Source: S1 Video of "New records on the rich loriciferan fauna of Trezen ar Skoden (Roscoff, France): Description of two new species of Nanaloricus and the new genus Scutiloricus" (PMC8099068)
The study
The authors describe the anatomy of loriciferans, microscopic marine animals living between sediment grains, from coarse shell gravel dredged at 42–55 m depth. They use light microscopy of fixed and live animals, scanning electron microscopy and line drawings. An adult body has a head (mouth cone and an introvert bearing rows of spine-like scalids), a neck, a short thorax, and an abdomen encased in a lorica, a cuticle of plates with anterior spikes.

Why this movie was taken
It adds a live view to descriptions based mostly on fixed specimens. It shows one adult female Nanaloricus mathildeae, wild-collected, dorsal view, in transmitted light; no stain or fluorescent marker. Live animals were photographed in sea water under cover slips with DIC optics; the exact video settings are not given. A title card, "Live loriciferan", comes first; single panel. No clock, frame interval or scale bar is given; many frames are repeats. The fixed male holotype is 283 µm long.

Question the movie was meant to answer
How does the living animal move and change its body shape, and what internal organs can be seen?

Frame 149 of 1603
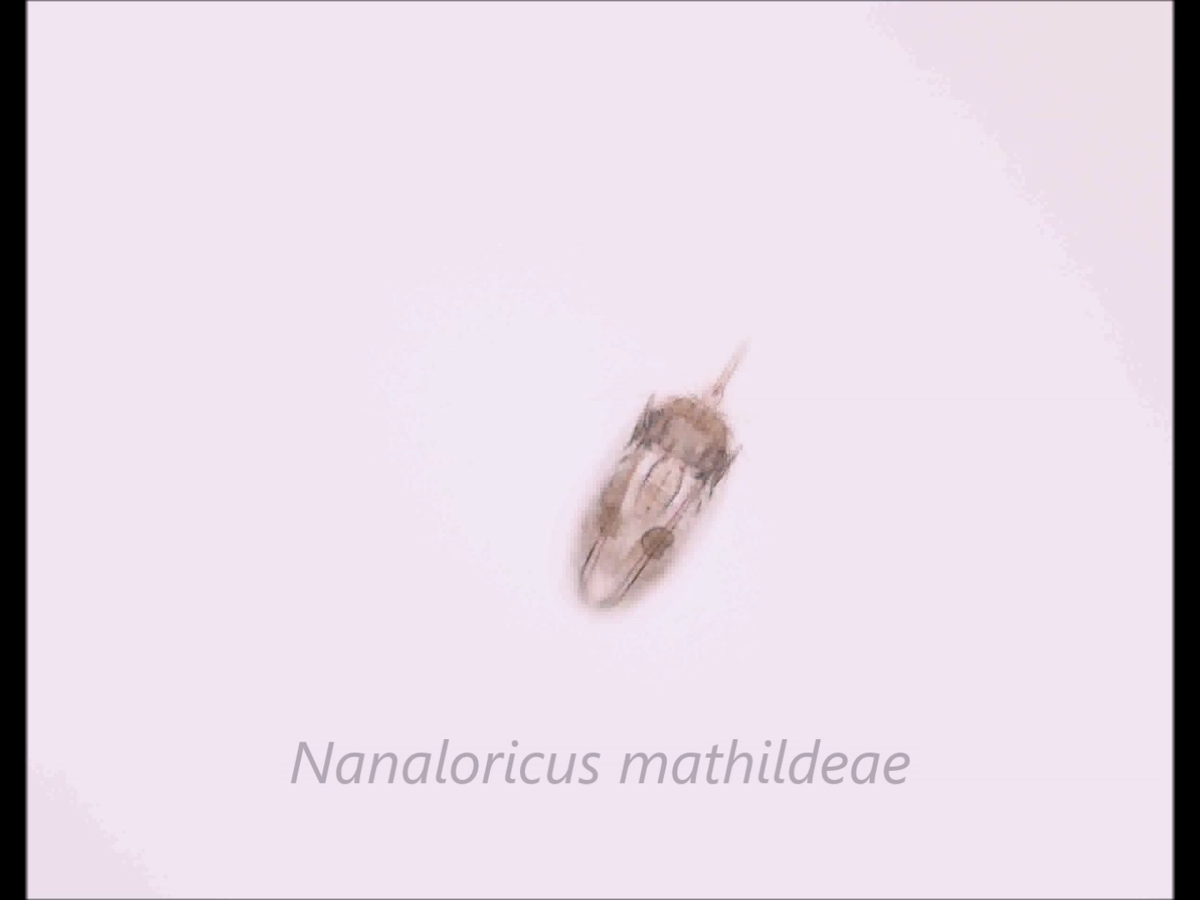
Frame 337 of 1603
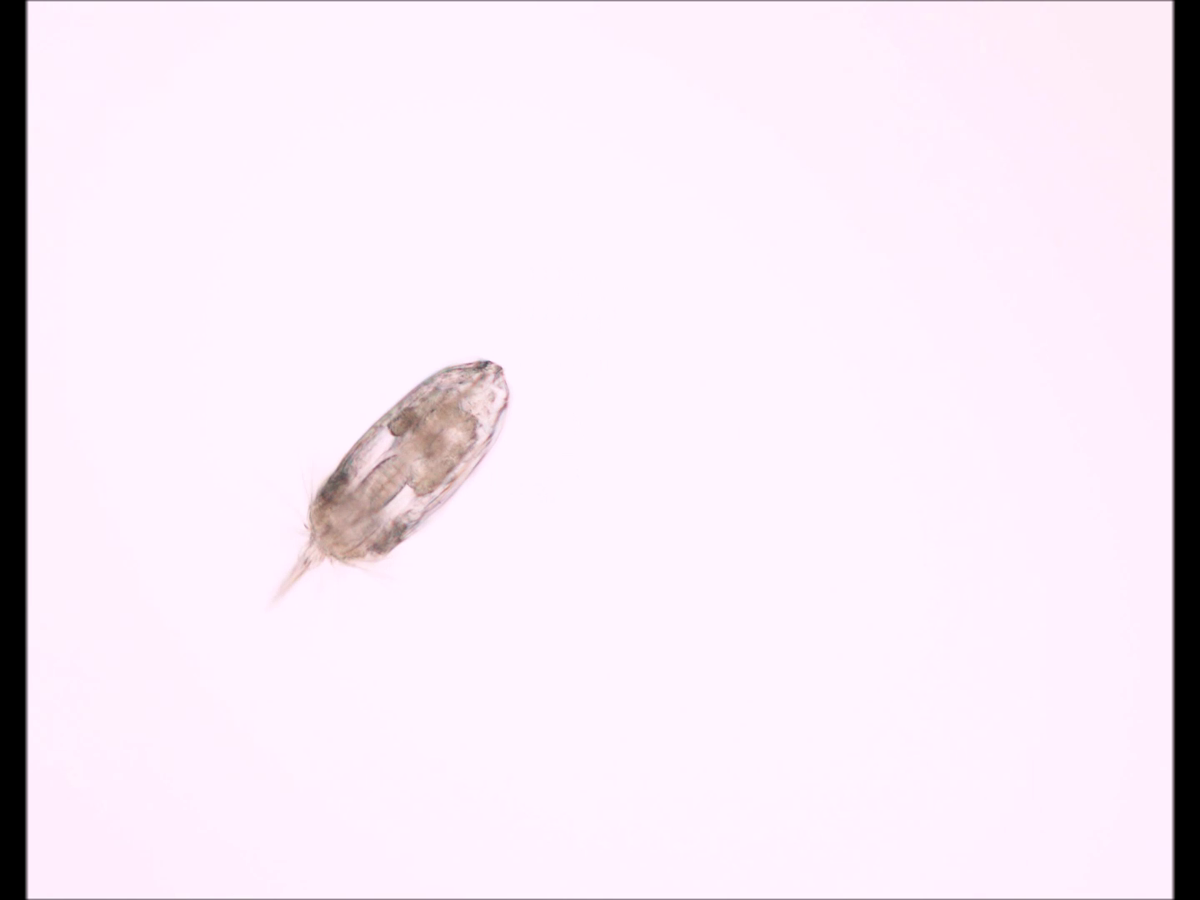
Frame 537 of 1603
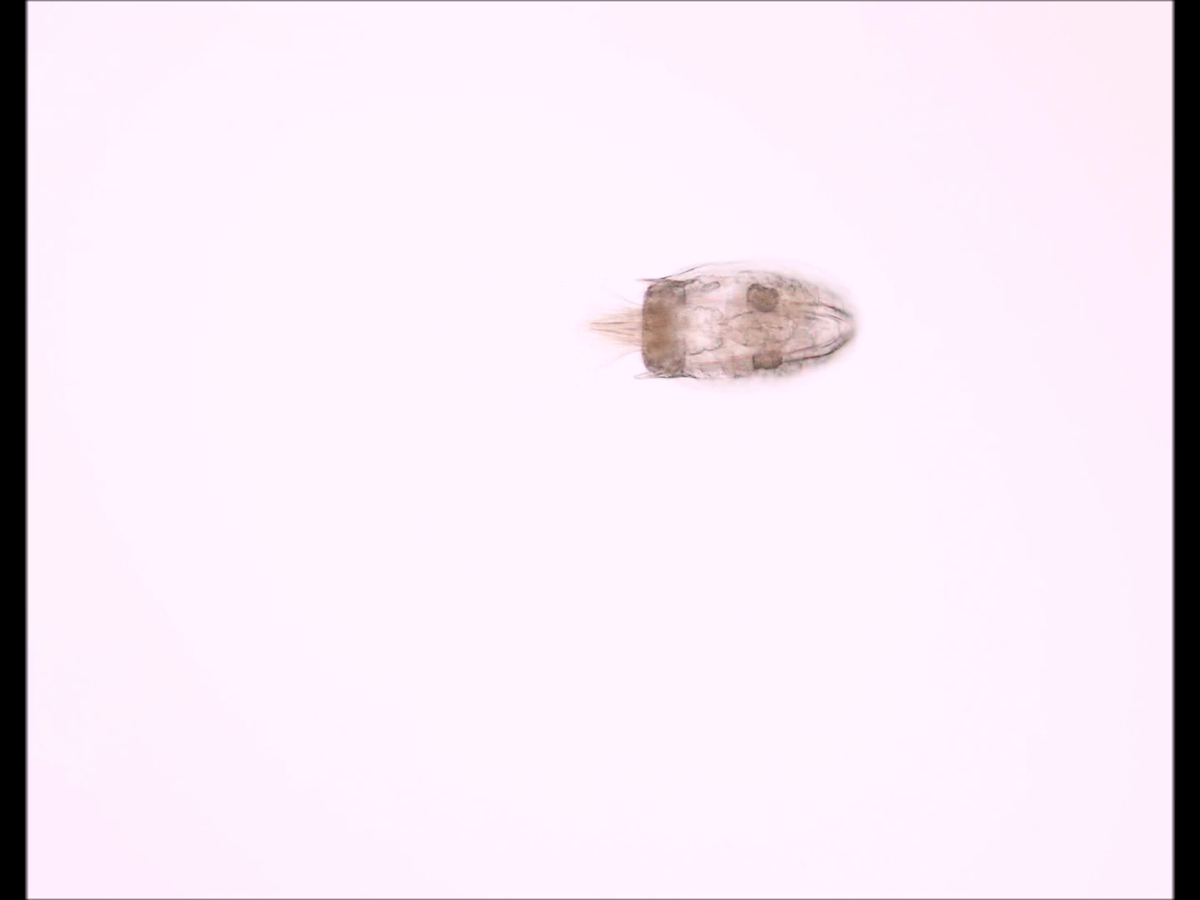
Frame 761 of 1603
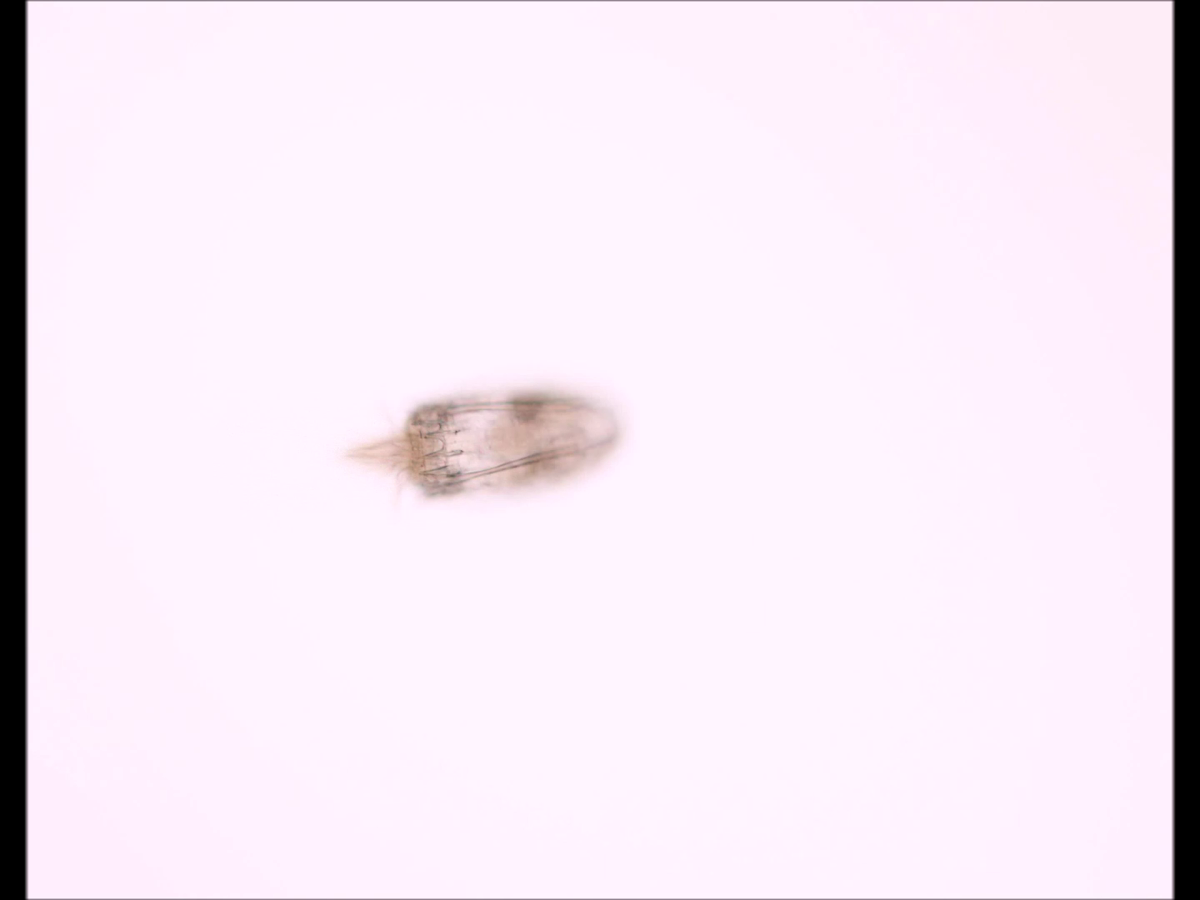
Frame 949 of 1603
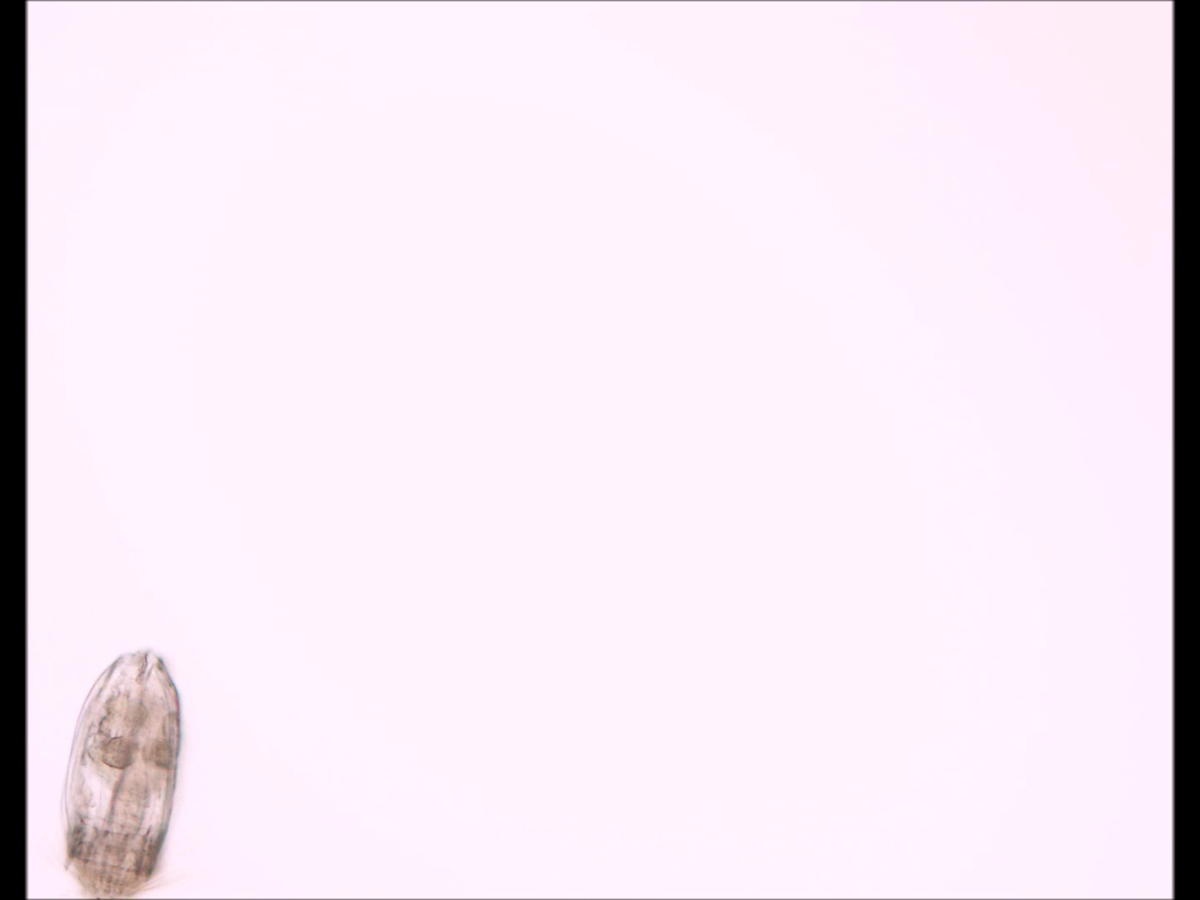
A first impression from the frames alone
Turning direction may be set by how the body is rolled: the granular mass lies outside the curve in both turning directions. Frames: early on (194 to 407) she turns clockwise in the image, and at 322, 337 and 364 the large lobed granular mass lies to the left of her heading. Late (1259 to 1601) she turns counterclockwise, and at 1302 and 1387 similar granular material lies to the right of her heading. In these views it is on the outer side of the curve. When the mass looks roughly central (492, 577), turning is weaker or reversing. Inference: she may not choose left or right turns. The head stroke could be asymmetric in body coordinates, for example always bending toward one body face, so that roll under the cover slip decides which way she circles. Roll could equally be a result of turning, and the mass may not be the same organ in both periods. The notes treat roll and turning separately.

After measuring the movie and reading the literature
Loriciferan leans as it turns either way
In the one live loriciferan filmed, 19 of 20 sizeable turns ended with the body rolled to the side that goes with that turning direction, but four turns began level or rolled the opposite way, so whether the lean decides the turn or comes with it is untested.

What decides whether this loriciferan turns left or right cannot be settled from one animal, one movie and every third frame. What can be shown is that turning and body roll go together.

A loriciferan moves by withdrawing its head and thrusting it out again. The first reader saw a granular mass on the outer side of the curve in both turning directions, and suggested that roll sets the direction. The heading track shows about 260 degrees of clockwise turning, then mainly counterclockwise turning with one clockwise interruption. With each pose rotated head-up, the dorsal lorica ridges and the two oocytes show the roll plainly: roughly 35 degrees one way at frame 313, 26 degrees the other way at 1018. The mass is not one organ. Fig 13 shows paired ovaries, and roll exposes the left one early and the right one late.

I re-scored 60 shuffled, randomly mirrored crops without the head. Of 20 turns larger than 12 degrees, 19 ended with the matching roll, one ended near level, and none opposed it. The roll before the turn matched in 16, was near level in 3 and opposite in 1. Once end roll is known, start roll predicts no further turning in the expected sense (+0.40, against -0.84 for end roll). Slight rolls of the same sign preceded a clockwise turn at 694 and counterclockwise turns at 856 and 1177, which meets the first reader's own test for refutation of roll as the sole cause.

Some results go the other way. Two of three later reversals followed a change of roll: flipped by 466, cancelled by 781. In the last cycles roll and direction are both constant. Roll may therefore bias turning.

Which comes first is mostly hidden. Among eight informative strokes, heading clearly changed before roll in one (1231-1237), ambiguously in one (289-295), and without any roll change in one (160-205); in five both changed within one sampling step. The head lies on the inner side of the turn in the sampled strokes I inspected. I infer, at about 0.5, that head, turn and lean belong to one jump, and that the lean lasts until a later stroke. A stroke fixed toward the dorsal face remains possible (0.25). Cover-slip contact is untested.

The source text searched and Figs 3, 10, 11, 12 and 13 do not address this. The nearest paper opened, on Nanaloricus muscles, describes backward movements and forward jumps with head extension; the passages read do not treat turning or roll. The new part is modest and concerns this one animal.

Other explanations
(a) Start roll alone sets direction (first reader). FOR: 16 of 20 turns match; start-roll rho -0.61 to -0.71 by hand; 2 of 3 later reversals had roll flipped (466) or cancelled (781) beforehand; late persistence. AGAINST: 3 near-level starts and 1 opposite start; similar small negative rolls preceded a CW turn (694) and CCW turns (856, 1177), the first reader's own refuter; partial +0.40. As sole cause about 0.1; as one bias among others about 0.3 (overlaps the best explanation).
(b) Stroke always toward the dorsal face, with roll gained early in the same stroke. FOR: the near dorsal face ends toward the inside in 19 of 20 turns; 5 of 8 informative strokes change both within one sampling step, so it is not excluded; the resting mouth cone tilts opposite to the roll shift (rho -0.77). AGAINST: the 1234 swing at unchanged roll, an 18-deg turn at zero roll (160-205), and the left head swing at 652-667 with little roll change. About 0.25.
(c) Slide or cover-slip contact or body tilt drives both. Not testable, no depth. About 0.15.
(d) Focus or parallax. Focus changes and deep-focus frames (232, 496, 562, 589) have no ridge reading, but focus cannot reverse the ridge shift from about +0.55 to -0.45 half-widths in step with direction. <0.03.
(e) Stage movement shifts position, not the body inside its own outline. Rejected.
(f) Chance alignment of four long runs in one animal: reduced, not excluded.

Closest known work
PMC3637080 (opened, by keyword passages): myoanatomy of adult Nanaloricus sp. It states that Nanaloricidae move by short backward movements followed by forward jumps with head retraction and extension, and suggests which retractors and scalids act. Same: the head cycle seen here. Left as new: the link between turning direction and body roll, and the head swinging to the inner side, in one animal.
PMC8099068 (source, opened by passages and figures): reports motion and retraction only.
PMC3749095, PMC10565385, PMC5126839, PMC4021568: search abstracts only, not opened; fossil or scalidophoran anatomy. Searches on body roll and turning returned nothing on loriciferans; PMC4963531 (sharks swimming rolled) is a distant analogy, not opened.

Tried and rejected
First tracking script returned no output; redone smaller. Change in roll as predictor of turn: weak (rho -0.22 ridges). The automatic darkness centroid agrees only moderately with ridge scores (rho 0.63) and is weaker throughout (start -0.40, end -0.59; signs 17/20 and 19/20). In the first scoring the late ridge values were near-constant estimates, signs 19/20 start and 20/20 end included near-zero starts, and the partial for start was +0.17; the re-score replaces these with 16/20 and 19/20 and +0.40. My earlier claim that yaw precedes roll in two strokes fell to one clear and one ambiguous. Late phase alone: start roll does not predict turn size (rho 0.14, p 0.74), with little variation. Without the late phase: start -0.47, end -0.77. Frame 922's width was spoiled by the border in the first scoring; re-scored in a check. Head/tail flips were corrected by continuity.

